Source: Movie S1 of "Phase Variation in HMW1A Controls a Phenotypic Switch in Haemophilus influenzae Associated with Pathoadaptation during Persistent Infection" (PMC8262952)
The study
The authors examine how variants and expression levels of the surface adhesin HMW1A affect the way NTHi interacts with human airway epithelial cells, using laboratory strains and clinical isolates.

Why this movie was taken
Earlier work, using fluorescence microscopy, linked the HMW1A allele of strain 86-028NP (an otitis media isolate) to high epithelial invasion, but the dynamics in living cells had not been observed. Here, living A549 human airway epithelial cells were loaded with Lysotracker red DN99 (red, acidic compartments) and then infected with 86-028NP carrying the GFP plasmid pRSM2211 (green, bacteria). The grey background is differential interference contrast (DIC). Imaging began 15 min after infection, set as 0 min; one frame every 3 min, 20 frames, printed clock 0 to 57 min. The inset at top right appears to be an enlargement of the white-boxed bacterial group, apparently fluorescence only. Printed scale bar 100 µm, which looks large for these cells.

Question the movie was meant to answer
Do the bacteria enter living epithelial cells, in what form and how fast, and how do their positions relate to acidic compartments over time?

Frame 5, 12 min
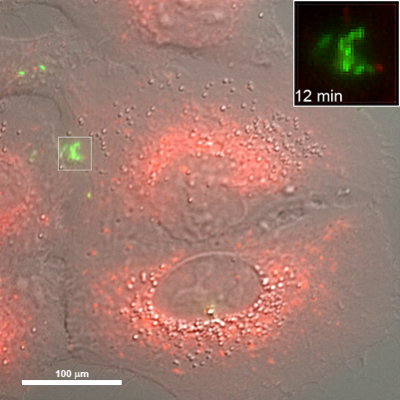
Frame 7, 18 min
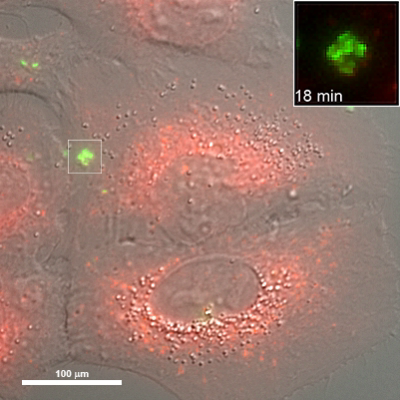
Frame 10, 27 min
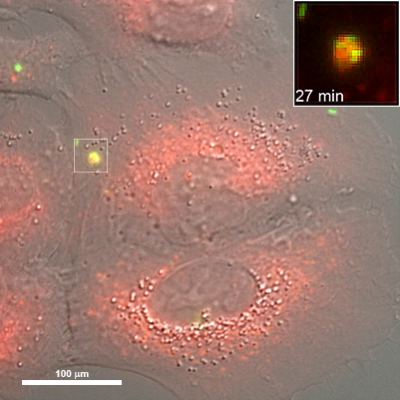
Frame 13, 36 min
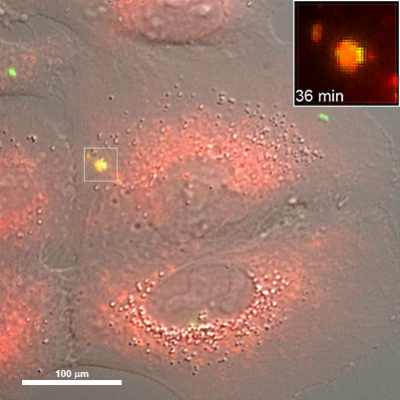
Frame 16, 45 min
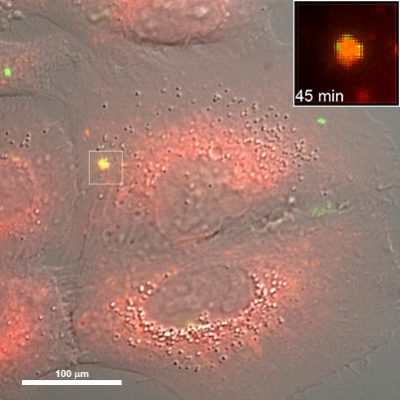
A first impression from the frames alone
Bacteria already on cells are gathered into compact groups at three separate sites. Frames: the boxed row becomes a compact cluster (12-27 min). Two clearly separated bacteria on the neighbouring cell come back together (12-27 min) and stay as one spot. Scattered rods at the cell border tighten into one group (39-57 min). Established knowledge: NTHi has no flagella. Inference: the host surface may build clusters after adhesion, for example by converging actin flow or adhesin-receptor patches. Group entry would then not depend only on aggregates formed in the medium. Gathering precedes any strong Lysotracker signal at all three sites, so it may be a step before or during engulfment.

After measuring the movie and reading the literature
Two bacteria separate, then reunite and stay together
In one movie of living lung cells, one pair of Haemophilus bacteria moved apart, came back together and stayed joined for the last 30 minutes, but other single bacteria nearby did not join anything, so this is one event and not a general gathering of bacteria into groups.

What cannot be tested comes first. There is one field, one focal plane, no membrane or outside-only label, no inhibitor and no second movie. Cause is therefore inferred throughout.

The first reader saw one process at three sites: bacteria on cells gathered into clusters before engulfment. Separated bacteria clearly come together at one of the three.

The boxed bacteria are a group from the first frame. They pack tighter: the green radius falls from 13.3 to 10.5 inset pixels between 18 and 24 min while Lysotracker in the group rises from 54 to 132 grey levels. A combined red and green outline shrinks less, and part of its fall comes by 15 min, before strong red. I read this as an engulfed aggregate tightening as its compartment becomes acidic. The source paper reports compaction inside the cell.

The border rods arrive out of focus at 39 min. Their spread halves by 54 min while their brightness rises sixfold. Settling into focus explains much of this.

The pair over the upper-left cell is a real event. Two rods touch at 9 min, are 21.8 pixels apart at 12 min, approach, and form one spot in all 11 frames from 27 min. Light and area of both rods are kept, so neither left the plane.

Was it inside the cell? DIC relief is lost by 6-9 min, the authors' sign of uptake, but focus can do the same. Red exceeds every random position in that region only from 48 min, so the spot is probably in an acidic compartment late in the movie. At union, red is within local background and possible bleed-through. That agrees with the first reader on one point: the pair unites before detectable acid. Whether this is on the surface or in a young vesicle is open; I favour the vesicle at about even odds.

Counts speak against general gathering. Both single bacteria that I could follow beside the boxed group failed to join: a satellite touched it at 21 min, then reddened and probably left; a lone rod reddened alone, and what is probably the same rod passed within about 14 pixels without joining.

Fig 1 displays the pair as two spots, then one, without comment. The 2016 study of this allele proposed clumped entry and named the alternative, entry followed by aggregation of bacterium-containing vesicles. What remains new is one live event consistent with that alternative. Surface clumping before uptake is known in another strain.

Deciding test: live stacks with a membrane marker and two colours of the same strain added in sequence, with and without microtubule disruption.

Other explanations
A. Host surface gathers bacteria before uptake (first reader). For: NTHi lacks flagella (established knowledge); the pair unites before any red that exceeds local background, and the boxed group starts to tighten before strong red by the combined mask. Against: 2 of 2 singles followed beside the boxed group do not join it; a satellite leaves it; the pair first moves apart; DIC relief is lost before the reunion. About 20% for the pair, 10% as a common step at all three sites.
B. Chance meeting and adhesin sticking, on the surface or inside. For: the strain self-aggregates. Against: the pair touched at 9 min and separated. About 15%.
C. Focus, tipping or overlap at different depths. For the pair: unlikely, since area and light of two rods are kept and they move together for 30 min; about 10%. For the border group: leading explanation.
D. The boxed group's shrinkage is GFP dimming. Partly: the combined red/green measure shrinks less (12.8 to 11.0 from 18 to 27 min, against 13.3 to 10.2 for green alone).
E. Pair never truly separated: held by one stretched vesicle or tether that recoiled. Not excluded; shares the 50% of explanation 2 in part, so true meeting of separate vesicles is less likely than that figure.

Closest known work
PMC8262952 (source, passages read): same movie; reports compaction of internalised groups; leaves out the pair and border rods in the passages found.
PMC4849778 (passages read), nearest: fixed cells, about 5-50 bacteria of this allele per Lamp-1 compartment. It favours clumped entry but states the alternative, 'independent entry by bacteria into cells, followed by subsequent aggregation of bacterium-containing vesicles', and cites earlier work with Hi375 clumping at the A549 surface before single-cell uptake. Left as new: one live reunion of two bacteria consistent with, not proof of, that alternative.
PMC10714817 (passages read): live confocal of the same strain with Lysotracker; measures overlap area; no reunion in the passages read.
PMC6135960 (passages read): NTHi macropinocytosis and intracellular communities; no live merging in the passages read.
PMC3750546 (passages read): live fusion of Chlamydia inclusions at the centrosome, over hours.
PMC3197191 (listing only): Bartonella aggregates taken up by invasomes.

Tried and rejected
Absolute-threshold shrinkage of the boxed group: GFP dims, so replaced by relative and combined masks. Red excess of 15 at the pair's union as evidence of acid: withdrawn, within local background and possible bleed-through. DIC texture after the early frames: compression pattern under bright green, not used. Random-motion test: assumes free diffusion and one pair picked after viewing; shows only that something holds the rods together. The satellite and lone-rod tracks have 3-min gaps and identity after 36 min is likely, not certain. Micrometres not given because the printed bar looks wrong.

